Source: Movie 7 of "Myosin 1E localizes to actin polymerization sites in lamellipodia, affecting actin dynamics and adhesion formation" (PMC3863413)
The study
The authors express fluorescently tagged Myosin 1 motor proteins, which can bind both membrane and actin, in cultured cells, mainly mouse embryonic RPTPα+/+ fibroblasts spreading on fibronectin-coated glass. They ask how these proteins behave in the lamellipodium, the thin sheet at the cell edge, and what Myosin 1E does there.

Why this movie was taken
It is raw data for single-particle tracking. The single grey-scale channel, labelled Myo1E, shows PAmCherry-Myosin 1E (a photoactivatable red tag); brighter means more tagged protein. It was filmed by TIRF, which shows only the layer next to the glass, with a 100× lens at 20 frames per second, using maximum 561 nm laser power and gain, so the image is noisy. For tracking, a lamellipodial region was cropped and rotated so that the cell edge lies roughly along the top. The caption does not name the cell line; the fibroblasts are likely. No clock is printed. Scale bar 5 µm.

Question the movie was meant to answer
How do Myosin 1E particles behave over time near the glass in the lamellipodium, and what kind of motion, if any, do they show?

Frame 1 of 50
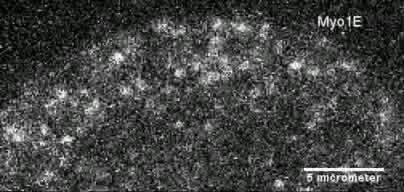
Myosin 1E sits at the interface between two structures in the lamellipodium: the plasma membrane and the branched actin network beneath it. In lamellipodia generally, filaments grow with their barbed ends facing the membrane, pushing the edge outward while the network flows rearward. Myosin 1E is a single-headed motor whose head binds actin and steps toward barbed ends, while its tail binds acidic phospholipids and, through an SH3 domain, partner proteins. A particle could therefore diffuse with the membrane, ride actin rearward, stay tethered, or be driven toward the edge. Tracking at 20 frames per second should separate these, although 50 frames cover only about 2.5 s, in which slow actin flow would carry a particle just a fraction of a micrometre.

At this moment, tagged Myosin 1E is gathered into discrete puncta near the glass, mostly within a few micrometres of the arched cell edge, with some at the very margin and fewer deeper in the cell. This suggests preferential recruitment to the lamellipodium, though closer membrane–glass contact there could contribute. The puncta differ in brightness, so some probably contain several molecules; in this noise, the faintest cannot be trusted. One frame cannot reveal their motion.

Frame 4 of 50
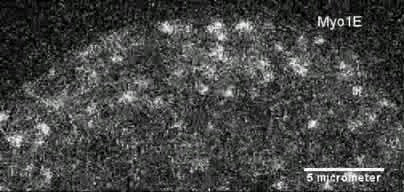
Over these 0.15 s, Myosin 1E shows two kinds of behaviour, and both occur at the margin and behind it. Three puncta at the very margin stay within about 0.3 µm of their starting positions, while a neighbouring one dims away. Farther back, one punctum about 2 µm and another about 3 µm behind the front also hold their places, and one deeper in the cell strengthens and stays put over the last two frames. Almost half of the clear puncta keep signal within 0.3 µm in every frame, so much of the protein probably remains bound to membrane, actin or both. The rest reshuffles almost frame by frame: a bright punctum behind the flank of the arc fades, and others show for a single frame.

This turnover is too fast for actin retrograde flow or motor stepping, which at typical rates would move a particle only tens of nanometres or less. Brief membrane binding and release, or lateral diffusion of membrane-bound protein, fits better. PAmCherry blinking or bleaching could also make puncta vanish, and noise makes linking the dim ones unsafe. No directed motion is evident, and the cell edge does not visibly advance.

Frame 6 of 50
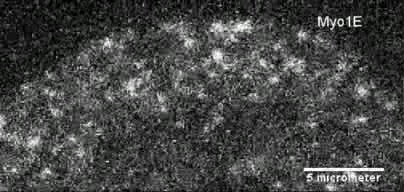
Myosin 1E keeps exchanging at the membrane–cortex interface, but some particles clearly outlast the surrounding flicker. Two of the three margin puncta stay bright and in place, while the third spreads and dims. A punctum just under 2 µm behind the edge persists through all 0.1 s. A new one appears near the flank margin and holds for two frames, as expected if protein is captured there. The deeper punctum that had been strengthening drops to a faint remnant within one frame, through release or PAmCherry blinking or bleaching.

One possible mobile particle, farther back on that flank, shifts roughly 0.6 µm and then about 0.3 µm, broadly toward the edge. If these are the same molecules, the speed far exceeds myosin-1 stepping, so lateral membrane diffusion fits better. Unrelated binding events could look the same, and two steps do not establish a direction.

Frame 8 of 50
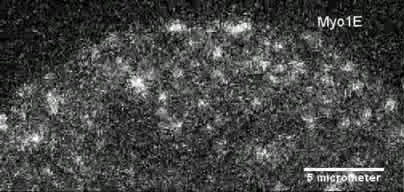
Myosin 1E is still divided between particles that reside at the membrane–cortex interface and a rapidly changing population. At the margin, the punctum that had spread and dimmed is replaced by a compact, bright one some 0.5–0.75 µm farther along the edge, where weaker signal was already present, and this holds for two frames. Binding at a neighbouring site, or movement along the edge, could explain that. One of its two bright neighbours disappears by the second frame, through release, photophysics or merging with the brighter one beside it.

Behind the edge, the punctum just under 2 µm in persists but weakens. Another, farther toward the flank, concentrates from a broad patch into a brighter spot after a shift of roughly 0.3–0.5 µm, then barely moves, consistent with mobile protein becoming tethered, probably to actin or a partner. Deeper, one of a close pair stays put while the other fades; a spot then appears over 1 µm away, too far to link safely. Residence is clearer than transport, and no directed run emerges.

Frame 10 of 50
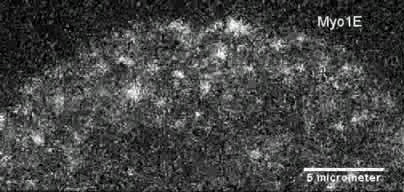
Myosin 1E now looks mobile at a site where I had suggested tethering: the bright punctum toward the flank shifts about 0.4 µm, then roughly 0.5 µm with its sideways direction reversed. That weakens the capture reading, although the spot is broad and irregular, so several molecules coming and going could move its centre. A smaller punctum deeper in may take two successive steps of about 0.4 µm away from the edge. At 8 µm/s, actin retrograde flow could not carry it, so membrane diffusion is likelier, if it is one particle.

Other protein is confined. Between these two, a faint punctum becomes compact and brighter while staying within about 0.1–0.2 µm, probably bound to actin or a partner. The one just under 2 µm from the edge regains brightness almost in place. At the margin, one punctum endures while the other weakens and spreads. Individual particles may alternate between diffusing and residing.

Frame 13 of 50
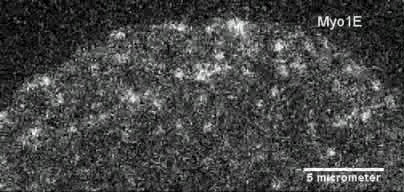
Residence now dominates for several Myosin 1E puncta. The brightest margin punctum and the compact one about 3 µm back each stay within about 0.1 µm for 0.15 s, even as the latter dims and recovers. Freely diffusing membrane protein should wander farther, so these are probably held to actin or a partner, although repeated binding at one site could look similar. The flank punctum I called mobile now shifts at most about 0.25 µm per frame before weakening, so tethering, perhaps intermittent, regains weight.

Other protein stays dynamic. The candidate that had stepped away from the edge is followed by two equally plausible spots, so its track is lost; a broad, irregular patch then assembles slightly nearer the edge, probably from several molecules arriving. A new punctum appears at the flank margin and holds for two frames, while deeper puncta vanish. Myosin 1E thus keeps exchanging around longer-lived sites, without a sustained directed run.

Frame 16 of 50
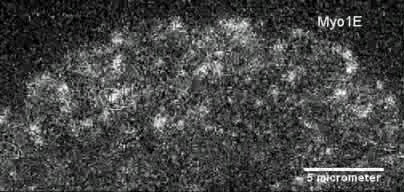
Myosin 1E's residence at the membrane–cortex interface fluctuates without clearly ending: the compact punctum about 3 µm back dims in the last frame but keeps signal within about 0.3 µm of its place. The brightest margin punctum also keeps its place but broadens and weakens, more like a cluster of molecules exchanging than one firmly held particle. Elsewhere residence continues, with a flank punctum steady for three frames before broadening. A new punctum about 6 µm behind the edge strengthens almost in place over the last two frames, consistent with capture by actin or a partner.

At one flank, Myosin 1E brightens along a curved stretch of margin over the last two frames. Several molecules probably bind side by side there, though movement along the edge could smear similarly.

On the opposite flank, the bright punctum that had slowed about 4 µm inside the margin becomes mobile again, and an outline drawn into the movie encloses it in the last two frames. It shifts about 0.8 µm toward the edge, then 0.2 µm, then 0.7 µm mostly parallel to the flank margin. In other work, membrane-bound myosins diffuse at about 0.16–0.2 µm²/s (PMC4860596, PMC5077179), or typically 0.2 µm per frame. The two long steps are therefore fast for one diffusing molecule, and a separate binding event remains possible.

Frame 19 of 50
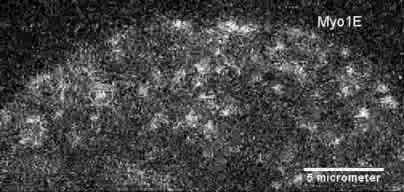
Myosin 1E stays bound at some sites but keeps exchanging at others, while one particle apparently travels. The outlined flank punctum continues along its flank, becoming indistinct in one frame and reappearing about 0.8 µm from its start after 0.15 s. Its path runs mostly parallel to the flank margin but brings it about 0.4 µm closer, to some 3.4 µm inside. At about 5 µm/s this is far beyond typical myosin-1 stepping; fast membrane diffusion could do it, and the indistinct frame makes the link uncertain.

Puncta roughly 2.5–3 µm behind the front margin hold within about 0.1–0.2 µm for 0.15 s. On the other flank, a diffuse spot turns compact and bright almost in place. Both fit protein retained by actin or a partner. At the front margin, one punctum dims for a frame and recovers at the same site, while the brighter cluster keeps its position but stretches along the edge.

Other residence is short. The punctum about 6 µm back, which I read as captured, splits and dims, so it was either held briefly or was a small cluster dispersing. Its fainter neighbour brightens while moving about 0.7 µm, mostly sideways, perhaps by membrane diffusion, though new arrivals could shift its centre. The curved flank stretch largely fades within one frame, leaving one compact punctum at the margin.

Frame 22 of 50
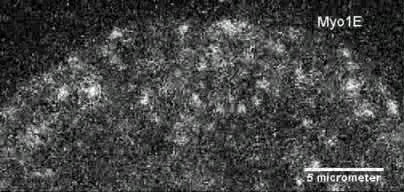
Myosin 1E's outlined flank punctum keeps travelling while residence continues elsewhere. It drifts about 0.5–0.6 µm in small, aligned steps over 0.15 s, now angled toward the flank margin and about 2.9 µm inside it, while a neighbour closer to the edge holds within about 0.25 µm. If the earlier links are right, it has moved almost 2 µm in 0.4 s. That weakens local confinement and exchange within a fixed cluster as explanations. At over 3 µm/s it still outpaces typical myosin-1 stepping, and retrograde flow would run the other way. Free membrane diffusion remains possible, because short random walks can look directed.

On the other flank, a compact punctum stays within about 0.1 µm for three frames, then broadens and dims. At the front margin's shoulder, another becomes distinct and holds for three frames. Both fit protein held briefly by actin or a partner, then released or exchanged.

The group about 6 µm back shrinks to a compact spot, then disappears, and brief spots nearby fail to link. The bright front cluster keeps its place but spreads rearward, again suggesting several molecules.

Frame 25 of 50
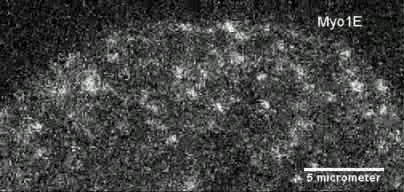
Myosin 1E still combines residence with mobility. The outlined flank punctum takes one step back, then turns more directly toward the margin, ending about 0.6 µm from its start and about 2.4 µm inside the edge after 0.15 s. The backward step and the changing heading suit diffusion better than smooth motor stepping, yet its path since it sped up still leads overall toward the edge.

Two other puncta about 3.5–5 µm behind the front diverge. One moves about 0.5 µm toward the edge in three small steps; its neighbour stays almost in place, then shifts about 0.4 µm sideways and slightly rearward. Such different paths argue against a shared flow, and membrane diffusion fits better, though exchange within clusters could also shift their centres.

Another punctum about 5 µm back strengthens while jittering within roughly 0.3 µm, so loose tethering to actin or a partner is plausible; a spot beside it vanishes within one frame. On one flank, a margin punctum appears faintly, brightens and holds its place for three frames, consistent with capture. The front cluster, which had spread, regains a compact core almost at the same site, suggesting that binding is favoured there even as molecules exchange.

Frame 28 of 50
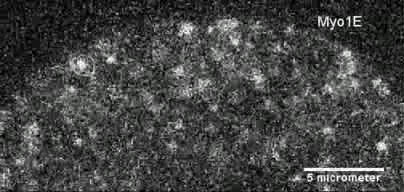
Myosin 1E's outlined flank punctum now makes its clearest approach to the margin: it shifts roughly 0.3 µm outward, smears and dims, then reappears compact still nearer the edge, about 1.2 µm from its start after 0.15 s. If all the links hold, it has covered about 3 µm net in 0.7 s and now lies just over 1 µm inside the margin. An outward run this long is less likely to be chance than any single interval, but its pace, about 8 µm/s here, is far beyond typical myosin-1 stepping and fast even for diffusing membrane-bound myosin. Because of the smeared frame, release and fresh binding nearer the margin could look the same. Its neighbour becomes compact and bright, finishing within about 0.2 µm of its start, which argues against the whole sheet moving.

Elsewhere residence persists. One front-margin punctum strengthens almost in place, another holds on the opposite flank margin, and a third, deeper on that flank, stays bright for three frames, consistent with retention by actin or a partner. The front cluster loses its compact core again. Of the two diverging puncta, the one that had drifted forward now stays bright within about 0.3 µm, as if retained, while the other weakens in place.

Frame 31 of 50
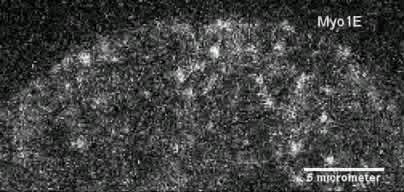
Myosin 1E's longest apparent run ends at the margin: the outlined flank punctum shifts about 0.5 µm farther outward, to about 0.7 µm from the edge, smears, then stays within roughly 0.3 µm and turns compact again. Over the preceding 0.75 s it apparently moved about 3.4 µm net, averaging some 4.5 µm/s, from almost 4 µm inside the margin. The stop fits arrival followed by capture by actin or a partner. What carried it is not shown: fast transport, an outward-biased stretch of diffusion, or successive binding events linked by chance would leave a similar path. Its neighbour disperses.

Elsewhere, a faint punctum about 2 µm behind the front strengthens almost in place over three frames, as expected if protein is being retained there. Two others, one 3–4 µm back and one deep on the flank, drift no more than about 0.25 µm, each brightening and then broadening.

Deep on the opposite flank, one newly visible punctum shifts about 0.3 then 0.5 µm sideways while another, 2–3 µm away, barely moves, so a shared flow is unlikely. The bright punctum that had persisted there vanishes in one frame, through release or photophysics.

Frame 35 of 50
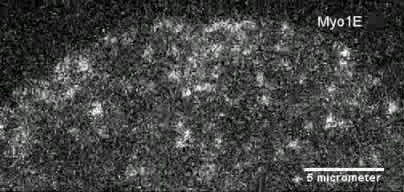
Myosin 1E now occupies the front margin as a line rather than as one or two puncta. From the second frame onward it is spread along about 2–3 µm of edge for roughly 0.15 s, outlasting the earlier flank stretch, so many sites there probably bind protein side by side while molecules exchange. The edge itself does not visibly advance.

Residence is common behind it. On one flank, faint signal condenses into a punctum that strengthens over three frames within about 0.2 µm, as expected for protein captured by actin or a partner, or for several molecules gathering. On the opposite flank margin, a new punctum also holds for three frames. The one 3–4 µm back shifts about 0.3 µm, then barely moves.

The formerly mobile flank punctum broadens and partly re-forms within about 0.4 µm, moving no nearer the edge, more like a loose cluster held close to the margin than one firmly captured particle. A deeper punctum drifts about 0.4 µm sideways, then vanishes, through release or photophysics. No directed run appears.

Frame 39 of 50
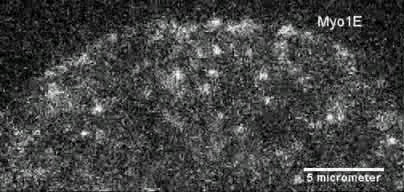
Residence is a common state of Myosin 1E here, both at the margin and several micrometres behind it, with about 10 of 24 clear puncta keeping signal near the same place throughout these 0.2 s. One punctum about 5 µm behind the front and another on the flank stay within roughly 0.2–0.3 µm, so they are probably held by actin or a partner. Being stationary does not mean being fixed to the glass: protein riding typical retrograde flow would move only some 10–20 nm in this time, too little to detect.

At the front, the line breaks into patches and one compact punctum that holds for three frames, while another persists on the shoulder. Myosin 1E also concentrates into a short streak along one flank margin, then spreads along it, suggesting exchange among neighbouring binding sites.

About 3–4 µm back, two puncta draw into one elongated signal before only the forward one remains; merging, release and photophysics cannot be separated. A cluster 6–7 µm back disperses. No sustained directed run emerges.

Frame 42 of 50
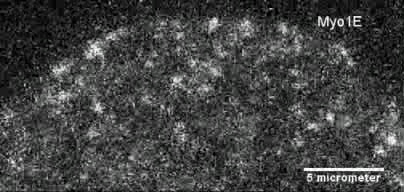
Myosin 1E is accumulating at one flank margin while several sites behind the edge keep holding protein. Two margin patches on that flank brighten over 0.15 s. The larger becomes broad, and its centre shifts roughly 0.7 µm along the edge toward the front. That suggests several molecules binding side by side, with exchange or lateral diffusion moving the centre, rather than one motor running.

On the same flank, a deeper punctum stays within about 0.2 µm despite broadening for one frame. Two others on the opposite flank hold equally well, even as a broad signal flares beside one of them for a single frame, so retention by actin or a partner remains likely. The punctum 3–4 µm back wanders 0.2–0.4 µm per frame, first rearward and then partly back, consistent with loose confinement.

The front patches settle into two compact spots at the margin. Farther back, two puncta smear or dim, return, then disappear by the last frame, through release or photophysics.

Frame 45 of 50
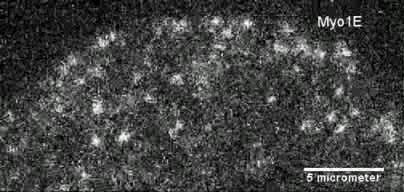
Myosin 1E residence persists over these 0.15 s and also forms anew, although most clear puncta still move or turn over. Two compact puncta at the front margin and one on its shoulder stay within about 0.2 µm throughout, as do deeper puncta on both flanks, probably through retention by actin or a partner. The one 3–4 µm back, which had been wandering, now stays within about 0.3 µm. The single-frame flare I noted last time was not just a flicker: a compact punctum follows about 0.4 µm away and holds for three frames.

Other sites suggest diffusion followed by capture. One punctum shifts about 0.5 µm toward the edge, then barely moves; on the opposite flank, faint signal shifts a similar distance rearward before becoming compact and bright. These opposite directions argue against shared transport, though rebinding could mimic both.

The flank-margin accumulation thins and re-forms closer to the front, so it was transient, while a row of puncta gathers behind the opposite shoulder, mostly too abruptly to link.

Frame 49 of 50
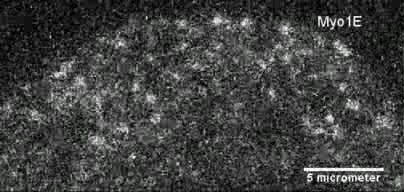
Myosin 1E continues to exchange around favoured sites, with long-lived and brief binding side by side. Both compact front-margin puncta stay within about 0.2 µm for another 0.2 s, one dimming for a frame and recovering, while the faint shoulder protein strengthens in place. A punctum deep on one flank has now stayed within about 0.2 µm for some 0.75 s. Retention by actin or a partner remains likely, though repeated binding at one site could look similar. On the opposite flank, another punctum resident for about 0.75 s stays bright for four frames, then drops to a faint, stretched remnant in a single step, through release or photophysics.

About 1 µm from a steady punctum, another appears abruptly, jitters within roughly 0.3 µm for three frames and vanishes; a spot then shows about 0.8 µm rearward. This could be a tether ending in a diffusive jump, but a neighbouring pair was already flickering nearby, so the link is unsafe. The row behind the opposite shoulder blurs, brightens into a broad patch, then scatters, more like transient gathering than a stable structure. No sustained directed run or edge advance is visible.

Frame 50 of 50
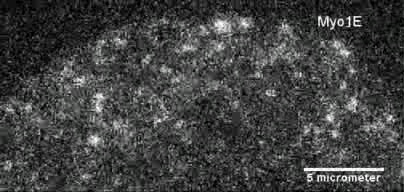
Over this last 0.05 s, Myosin 1E keeps residing at some sites while turning over at others. At the front margin, one compact punctum holds within about 0.1 µm. Its brighter neighbour broadens and its centre moves about 0.3–0.4 µm rearward, too far for retrograde flow in one frame, so exchange within a small cluster fits better than a single tethered particle. Several puncta on both flanks stay within about 0.2 µm, and one deep on a flank becomes compact and brighter almost in place. The deep flank punctum that had just dropped away is bright again at the same site, beside a second spot, so its loss was blinking or release followed by rebinding. Meanwhile, a punctum about 5 µm behind the front disappears in one step, through release or photophysics.

Across 2.5 s, the protein shows brief binding, residence lasting 0.75 s or more at some sites, and displacements of several tenths of a micrometre per frame. One flank punctum apparently ran about 3.4 µm toward the margin over 0.75 s and stopped there; diffusion or chance linking could still explain it. The long-lived puncta show no shared drift, although flow of 0.05–0.1 µm/s would be hard to detect here.

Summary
Myosin 1E can link membrane lipids, through its tail, to actin, through its motor head, so its motion reflects which partner holds it. Over about 2.5 s, tagged protein near the glass formed puncta throughout the lamellipodium, roughly twice as dense in the outermost micrometre as in most of the sheet behind. Many puncta formed and vanished within tenths of a second. Others kept signal within 0.1–0.3 µm for far longer, several for 0.75 s or more, probably held by actin or a partner or renewed by binding at one site. Some shifted 0.3–0.8 µm per frame, far too fast for typical myosin-1 stepping. One bright flank punctum, marked by an outline drawn into the movie, apparently moved from almost 4 µm inside the margin to about 0.7 µm from it between 0.65 and 1.4 s, then slowed and later broadened there. Protein lined 2–3 µm of the front margin at about 1.55–1.7 s, broke into patches by 1.9 s, and occupied two compact sites there from about 2.05 s to the end. The edge did not visibly advance. Release, blinking, bleaching and rebinding could not be separated.

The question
The movie answers this partly. Myosin 1E particles show three kinds of behaviour: brief appearance, lasting residence, and rapid displacement, which in one case adds up to a run toward the edge. In most intervals, roughly a quarter to a half of the clear puncta kept signal within 0.3 µm in every frame. The run covers frames 14–29: about 3.4 µm net in 0.75 s, or 4.5 µm/s, first mostly along the flank margin and then outward. Steps of the same lengths in random directions would go that far about 1% of the time, but this run was picked from many particles, so chance is not excluded. In other work, membrane-bound myosin-1c moves actin at only tens of nanometres per second and diffuses at about 0.16 µm²/s (PMC4860596), and myosin-10 diffuses at about 0.2 µm²/s, with short random walks sometimes looking directed (PMC5077179). The run is therefore too fast for typical myosin-1 stepping and fast even for such diffusion; fast transport, biased diffusion ending in capture, and linking of separate binding events all remain possible. Other puncta moved in different directions, so a shared flow is unlikely. The longest-lived puncta showed no common drift, but the uncertainty, about 0.06 µm/s, still allows slow actin-coupled movement.

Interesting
The flank punctum's run ends where it meets the margin, as if Myosin 1E were delivered to the edge and retained. Confidence that the outlined signal moves outward is moderate; confidence that it is one particle under directed transport is low. Sparser activation with a brighter, steadier dye would secure the links, and motor-head or tail mutants, or actin disruption, would show what the movement needs.

A site about 3 µm behind the front carries signal within roughly 0.3–0.4 µm of one place in almost every frame from 1 to 39, about 1.9 s, and one flank-margin site does so from about 0.65 s to the end. Such persistence outlasts the surrounding turnover, and randomly shifted positions did not reproduce residences of 0.75 s or more. Protein may stay at, or keep rebinding to, a favoured actin structure or early adhesion. I am fairly confident of the persistence, less of its cause; co-imaging actin, β3-integrin and paxillin would test it.

The front margin repeatedly gathers protein while its pattern changes from cluster to line to two spots. Membrane-bound protein may exchange among many edge sites. I am fairly confident of the enrichment, less of the exchange; a membrane marker would control for glass contact.

